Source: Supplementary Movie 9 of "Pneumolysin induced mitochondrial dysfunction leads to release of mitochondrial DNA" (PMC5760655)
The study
The authors expose human alveolar epithelial cells and living human lung tissue to Streptococcus pneumoniae or to its purified pore-forming toxin pneumolysin (PLY), and use live imaging to test whether and how the toxin affects mitochondria.

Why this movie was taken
It is the 1.0 µg/ml PLY condition in a set on mitochondrial membrane potential; companion movies show 0.1 µg/ml PLY and unstimulated cells. The cells are A549, a human lung alveolar epithelial line, loaded with TMRE (red), a dye held in mitochondria by their membrane potential. It is used in non-quenching mode, so lower red signal means depolarization and higher signal means a larger potential. Grey is transmitted light (DIC), showing cell outlines and shape. Single panel, confocal time-lapse. The printed clock runs from -60 s to 800 s; negative times appear to be before toxin addition, and a "+ PLY" label marks toxin present. The frame interval is not stated. Scale bar 35 µm.

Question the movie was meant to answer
Does mitochondrial membrane potential change after this dose of PLY and, if so, in which direction, how soon, and how uniformly across the cells?

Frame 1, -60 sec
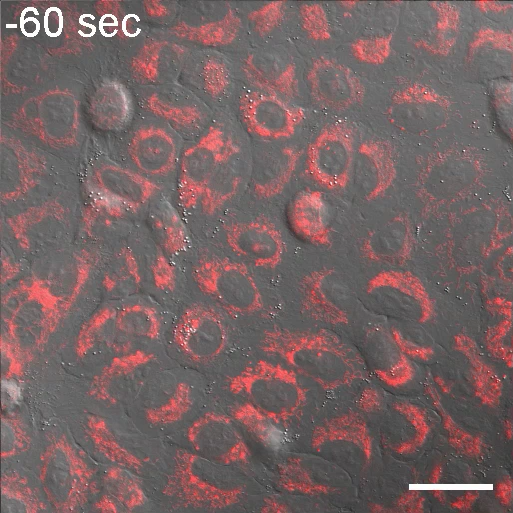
These A549 cells form a nearly confluent alveolar epithelial sheet, and before toxin their mitochondria are energized. The respiratory chain pumps protons out of the mitochondrial matrix, and the resulting inside-negative potential drives ATP synthesis and draws in the cationic dye TMRE. Threads and grains of TMRE ring the nuclei or cap one side of them, while the nuclei stay largely dark, as expected if the dye is held in polarized mitochondria. In flat, spread cells, separate filaments reach outward, so at least part of the network is still elongated.

The cells already differ: some carry dense, bright perinuclear clusters and others a sparse, dim network. Mitochondrial mass, potential and focal depth could all contribute, so each cell is best judged against its own baseline. Most cells are flat with smooth nuclear outlines and no evident blebs; a few are rounded and raised, perhaps dividing or loosely attached. The small refractile granules are probably lipid droplets or lamellar body-like vesicles.

Pneumolysin is known to bind membrane cholesterol and assemble into large pores that admit calcium. The experiment asks whether that insult collapses or raises the mitochondrial potential. Because TMRE uptake also depends on the plasma membrane potential, dye loss could partly reflect depolarization there.

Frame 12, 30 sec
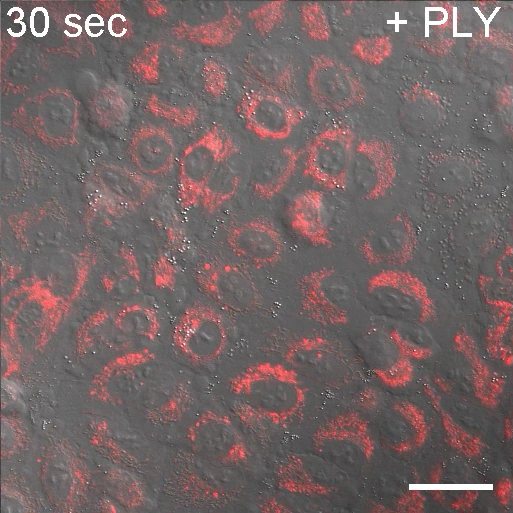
Pneumolysin is already depolarizing mitochondria, but cell by cell rather than across the whole sheet. TMRE held steady until toxin addition, had begun to fade in a few cells by 10 s, and by 30 s roughly a third of the cells have lost 40% or more of it while close neighbours keep bright perinuclear crescents. That mosaic argues against bleaching or a uniform focus shift, although focus may contribute around the raised cells. No cell shows a convincing TMRE gain.

Loss is patchy within cells too: some keep a few bright, rounded spots in a faded network, perhaps swollen or still-polarized mitochondria. Peripheral filaments give way to grains, suggesting early fragmentation or selective loss of dye from thin tubules.

The plasma membrane responds first: one rounded cell already has a smooth bleb in the first frame with toxin, before dye loss is clear, and its raised body then flattens. Cell borders soften and nucleoli begin to stand out. Pore-driven ion and water entry fits this, with calcium overload probably depolarizing mitochondria. Plasma-membrane depolarization could also release dye, and unequal pore loads could explain the staggered timing.

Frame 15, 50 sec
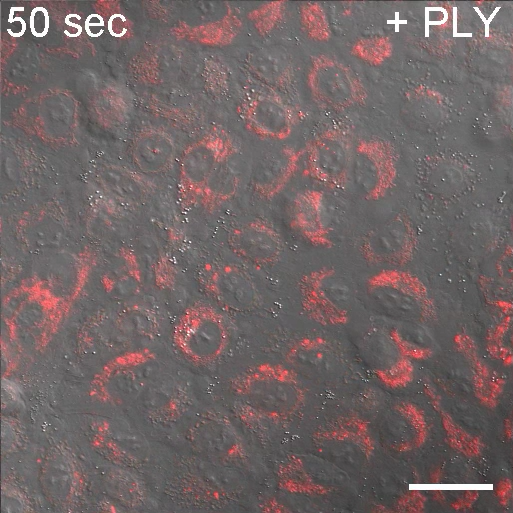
Depolarization is spreading by recruiting new cells: about half of them have now lost at least half their starting TMRE. Several that still held strong TMRE at 30 s, including a cluster of neighbours around the upper centre of the sheet, have lost much of it. Most cells fade progressively over some 20-40 s, as expected if their mitochondria fail at slightly different moments while calcium and ion loads build. One cell with a complete perinuclear ring keeps only an arc and scattered spots. Others, especially the crescent-bearing cells, remain almost unchanged, so the staggered response persists and still argues against bleaching.

In several faded cells, fine granules stand out in DIC where TMRE was, hinting that the mitochondria remain in place but are rounded or swollen. Nuclei and cytosol do not brighten lastingly as TMRE leaves, so released dye is probably diluted or escaping the cell, consistent with a depolarized plasma membrane. The few large bright spots endure, perhaps as mitochondria that still hold potential. The bleb has not clearly grown, and no cell shows a convincing TMRE gain.

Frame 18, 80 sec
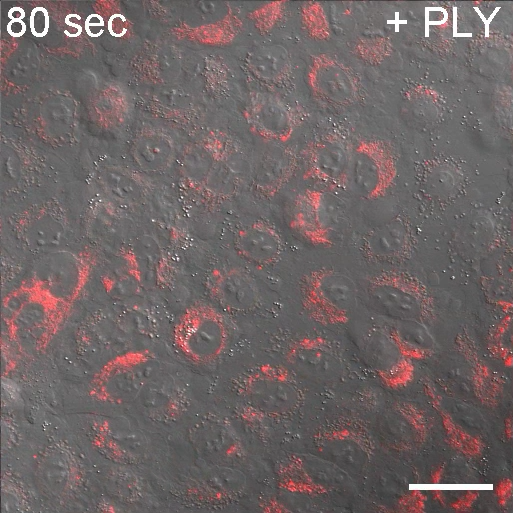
Pneumolysin's effect has now reached cells that had resisted it: some of the bright crescent-bearing cells described as nearly unchanged at 50 s are depolarizing, and about three quarters of all cells are below half their starting TMRE. One loses most of its perinuclear cap within about 20-30 s, and another dims more gradually. In an elongated neighbour, TMRE leaves one end first while the other stays partly loaded, so mitochondria within a cell do not fail together, perhaps because calcium or ion entry is uneven. Other crescents and a complete perinuclear ring still hold dye, which suggests that resistance is often a delay of variable length.

Where TMRE fades, discrete rounded granules emerge in DIC in the same perinuclear zone. This strengthens the case for mitochondria fragmenting or swelling in place, though a sharper focus at 80 s contributes and vesicles could look similar. The smooth domes visible now are not clearly new: one is the body of a cell that was already raised before toxin, another the early bleb.

One late ring brightens along one side, by about a quarter over its own baseline, while its other side holds level. Sharper focus may add to this, so hyperpolarization is possible but not shown.

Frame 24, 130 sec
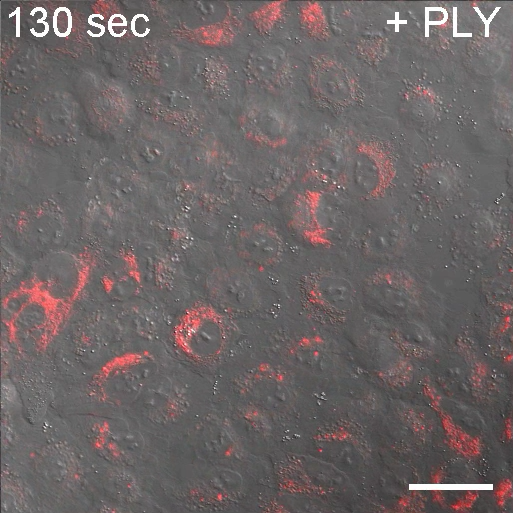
Pneumolysin keeps depolarizing the remaining energized cells, now at very different speeds. A cell whose smooth body was already raised before toxin loses more than half of its bright TMRE cap within about 20 s, along with the adjoining strip, then fades slowly. A nearby crescent and a complete perinuclear ring lose dye over some 20-50 s, and another crescent dims mostly in the last 20 s. The fast collapse suggests a threshold event, possibly permeability transition under calcium overload; the slow fades could be mitochondria failing one by one or dye leaving as the plasma membrane depolarizes.

As the cap empties, granules stand out in the same zone in DIC while focus is still sharp, supporting rounded or swollen mitochondria left in place. In some emptied cells the nucleus has drawn in too: one shrinks from about 15 to 11 µm across after its ring faded, and its nucleoli become prominent.

A cell group that stays bright keeps a threadlike network. A granular cell and a neighbour of that group even rise 15-20% above their own baseline, more than any unstimulated cell in the companion movie. Transient hyperpolarization before failure could explain this; so could mitochondria thickening or entering focus.

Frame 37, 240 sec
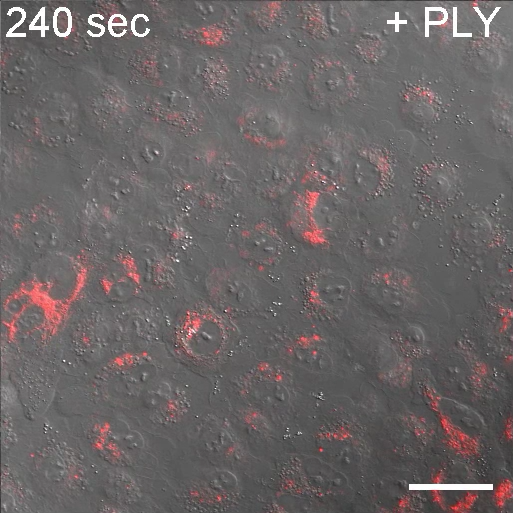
Depolarization is now slowing: most susceptible A549 cells have already lost much of their TMRE, and only a few late ones still fail. The crescent below the bright cell group loses its tail by about 160 s and shrinks to one patch by 190 s, which then persists. Another crescent fades mainly by 160 s. The granular cell's perinuclear ring, which had brightened, falls to about two thirds of its baseline, keeping signal longest on one side. Partial, regional loss favours mitochondria failing individually, and plasma-membrane depolarization alone should not leave such sharp survivors.

In the emptied crescent tail, a row of rounded bodies follows the former TMRE arc. Such beads now circle many nuclei, consistent with fragmented, swollen mitochondria, probably from calcium overload and matrix water uptake, although sharper focus helps reveal them.

Nuclei of many depolarized cells are now smaller and rounder, with bold nucleoli and crisp rims. Loss of cytoskeletal tension or chromatin condensation in an altered ionic milieu could do this.

The bright group largely keeps its threads, losing signal at its edges, and several other cells change little. Perhaps they carry fewer pores or repair them faster.

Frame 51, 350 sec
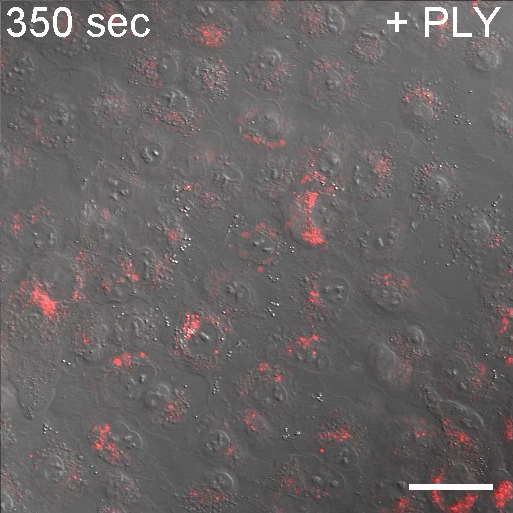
Pneumolysin has now overcome one of the most resistant groups: the bright cells that kept threadlike mitochondria at 240 s are depolarizing from their extensions inward. Their network is largely intact until about 290 s, then the thin arms around the nuclei fade. By 340-350 s only a dense core holds strong TMRE, and the longest arm is a trail of faint grains. The adjoining cell's two patches break into spots, mostly between 310 and 340 s, while the elongated cell at lower right loses its streak from about 290 s, leaving granules along the emptied tail.

So what I read as possible protection or faster repair was, for these cells, mainly delay. Peripheral mitochondria may meet incoming calcium first, though the thicker core could simply stay visible longer. Filaments again become grains as potential falls, supporting coupled fragmentation.

Already faded cells change little and many keep their residual bright spots, so bleaching remains unlikely. The central crescent and some cells at the lower right edge still hold TMRE.

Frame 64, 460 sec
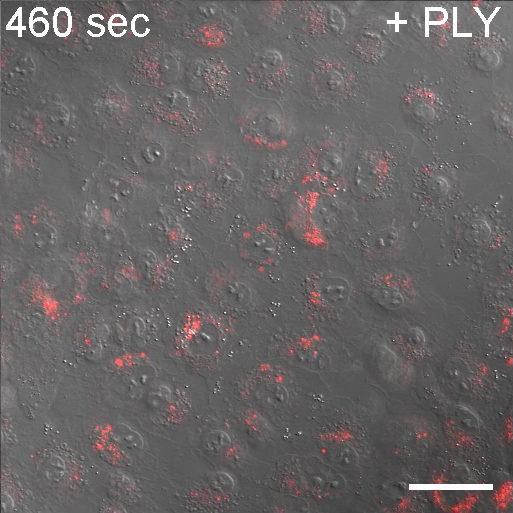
Mitochondrial depolarization has nearly reached a plateau: over these 110 s no new A549 cell shows an abrupt collapse. The central crescent, the perinuclear cap of the granular cell and many rounded bright spots hold their TMRE in almost the same pattern. This stability suggests that the surviving mitochondria either keep a reduced potential or retain residual dye; TMRE alone cannot separate these. It also weighs further against bleaching as the cause of the earlier losses.

The exception is the late-failing group at the left. Its dense core dims gradually from about half to a third of its starting TMRE and looks more diffuse, while the grainy arm beside the neighbouring nucleus thins, so some loss continues slowly. Softer local focus may exaggerate this.

The elongated cell at lower right, which depolarized late, now undergoes the nuclear change that early cells showed: its long, smooth nucleus draws in by about a third, mostly by 400 s, and its nucleolus stands out. Nuclear contraction therefore follows this cell's own mitochondrial failure rather than one clock for the sheet. The outlines of this cell and of the tapered cell below the left group become hard to trace, but rupture is not shown. Beaded granules stay around the nuclei, with no visible recovery of threadlike networks or potential.

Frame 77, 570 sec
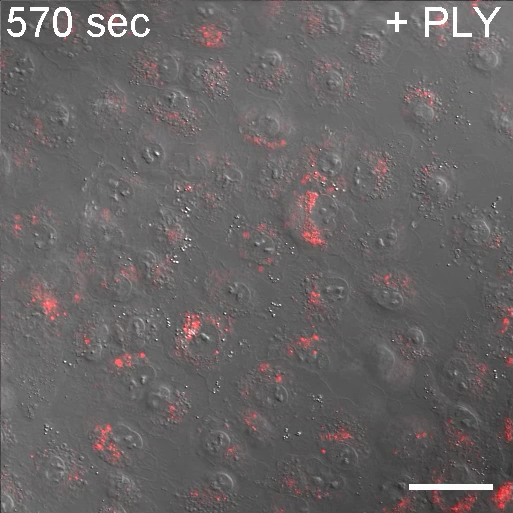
The A549 sheet has settled into a nearly stable, mostly depolarized state. No cell collapses abruptly over these 110 s, and none visibly regains TMRE or a threadlike network, so any pore repair has not restored potential on this timescale. The central crescent, the granular cell's cap and most bright spots persist almost unchanged.

Slow loss continues in a few late cells: the arc at the lower right edge dims along its thinner arm, and the left group's grainy arm thins further. That group's core now resolves into rounded spots; its diffuse look at 460 s was therefore probably partly focus, though the spots also fit fragmentation.

Spots and DIC granules keep nearly the same positions throughout, whereas in the unstimulated companion movie granules rearrange clearly over the same interval. Organelle transport has therefore largely stopped, perhaps through calcium-arrested motors or falling ATP, neither of which this movie reports. Most nuclei, already contracted, now keep their size, so the gross changes in cell structure have largely ended too.

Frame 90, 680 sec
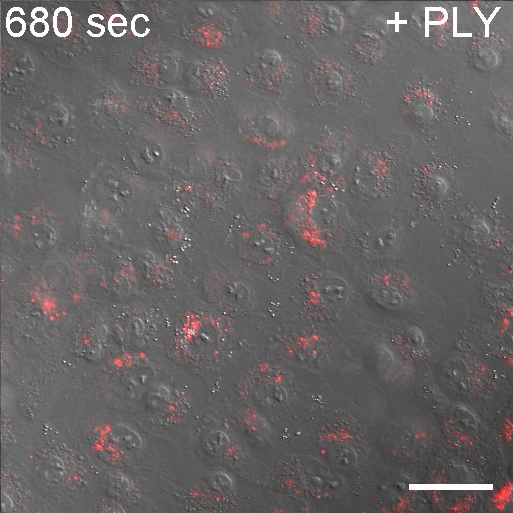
The A549 sheet stays on its depolarized plateau: over these 110 s no cell collapses abruptly, and none recovers a threadlike network. The granular cell's perinuclear cap, the central crescent and most bright rounded spots are almost unchanged. The crescent's two bright ends stay joined by a narrow bridge that was already thin minutes ago.

Slow loss is now confined to a few late cells, clearest in the thinner arm of the arc at the lower right edge, where mitochondria are probably still losing potential individually, or slowly leaking residual dye. The dense patch beside it does the opposite and brightens to above its own pre-toxin level. That cell is cut off by the edge of the field, so compaction or movement into focus could raise its TMRE as well as a larger potential. The long-lived spots could hold a true potential or just bound dye; an uncoupler added at the end would distinguish them.

DIC granules and nuclei also hold their positions and shapes, so organelle transport still looks stalled and no further swelling is evident. Other cells can shed or internalize toxin pores within minutes, but any such repair here has not visibly re-energized the depolarized mitochondria.

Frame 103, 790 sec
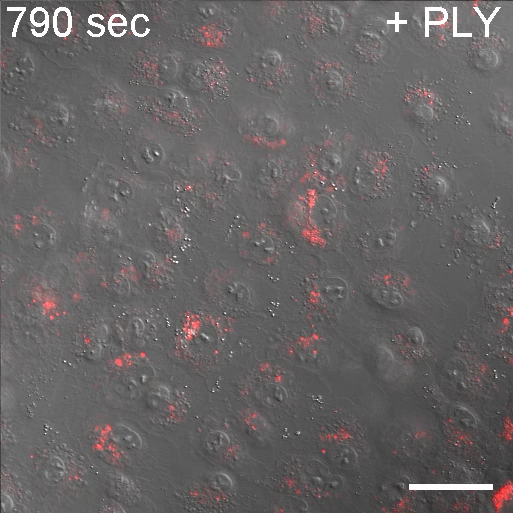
The A549 sheet remains depolarized, and only a few late cells still change. The arc at the lower right edge loses most of its remaining thin arm, while the dense patch beside it brightens a little more and is now clearly brighter than before toxin. Opposite trends so close together argue against a local focus or illumination change alone, but because the patch's cell is only partly in view, compaction remains as likely as hyperpolarization. The central crescent holds its TMRE to within a few percent, ends and narrow bridge alike, so its surviving mitochondria are not failing on this timescale. Loss as slow and local as the arc's fits mitochondria failing individually, probably under lingering calcium and ion stress, rather than a cell-wide collapse.

Elsewhere, the residual spots, beaded granules and nuclei hold their pattern, with no recovery of threads or potential.

Across the movie, then, this dose lowers TMRE within about 10 s of toxin, recruits cells unevenly over roughly six minutes, and leaves a depolarized but incompletely emptied sheet. A few cells brighten modestly before failing, but sustained hyperpolarization is not shown, and TMRE alone cannot exclude a plasma-membrane contribution to the loss.

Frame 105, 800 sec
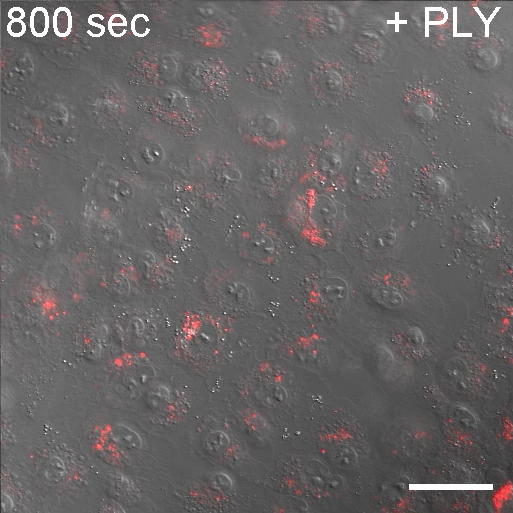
The A549 sheet does not visibly change over these last 10 s: most cells stay depolarized and none regains TMRE or a threadlike network. The central crescent keeps its bright ends joined by the same thin middle bridge it has had for minutes, so these survivors are stable rather than at the start of a collapse like those in the first minutes. The granular cell's cap, the rounded spots and the dense patch at the lower right edge also hold their signal, and the beaded granules and contracted nuclei stay in place.

The movie therefore ends with injured cells still in position and their nuclei still outlined, so mitochondrial failure here does not require visible cell disintegration. Whether their plasma membranes remain leaky, and whether the last TMRE-positive mitochondria would recover or fail later, cannot be read from this movie.

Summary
A549 mitochondria normally hold an inside-negative potential that drives ATP synthesis and retains TMRE. At -60 s they form threads and grains around the nuclei, with signal differing between cells. Pneumolysin, known to form large cholesterol-dependent pores, breaks this state quickly: TMRE begins to fall in some cells by 10 s, about half the cells are below half their starting signal by 50 s, three quarters by 80 s and nearly all by 350 s. Each cell usually fades over some 20-40 s, but at its own time. Resistant crescents fail between about 60 and 240 s, and a threadlike group at the left holds until about 290 s. As TMRE leaves, threads give way to grains and rounded granules stand out in DIC, suggesting fragmented, swollen mitochondria; nuclei then shrink and round up. Calcium probably links the pores to this failure. It is not measured here, but in the same-dose companion movie Rhod-2 jumps within about 20 s of toxin, and in another, mitochondrial calcein is lost cell by cell over minutes, as expected for permeability transition. From about 350 to 800 s the sheet stays mostly depolarized, with slow losses in late cells, persistent bright spots and no visible recovery.

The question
Yes: TMRE falls, indicating depolarization, from about 10 s. Displayed TMRE over the field drops by about 80% by 350 s and little more by 800 s, whereas unstimulated cells lose only about 7% over the same recording, so bleaching cannot explain it. The response is widespread but uneven in onset, speed and completeness. A few late-failing cells first rise 10-25% above baseline, and one patch at the field edge ends clearly brighter than it began. These could be local hyperpolarization, but thickening, cell movement or focus could do the same.

The movie clearly answers direction, onset and uniformity in this field, but only partly isolates mitochondrial potential: plasma-membrane depolarization can also release TMRE, and focus shifts affect faint changes.

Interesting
1. Nuclei shrink and round up after their own cell depolarizes: one goes from about 15 to 11 µm across between 80 and 130 s, and a late-failing cell's nucleus shortens by about a third between 350 and 460 s. This could mean chromatin condensation or loss of cytoskeletal tension. I am confident of the smaller outlines, less of volume loss. Three-dimensional imaging of a nuclear label, with and without extracellular calcium, would test it.

2. Rounded TMRE spots persist from the first minutes to 800 s in otherwise faded cells. They could be mitochondria that keep potential or dye trapped elsewhere. Persistence is clear, identity uncertain. A potential-independent mitochondrial marker and a terminal uncoupler would separate these.

3. Spots and DIC granules barely move between 350 and 800 s, whereas DIC texture rearranges clearly within 40 s before toxin and throughout the unstimulated movie. Organelle transport has largely stopped, perhaps through calcium or ATP loss. I am confident of the arrest, not of its cause. Tracking tagged organelles alongside calcium and ATP sensors would test it.

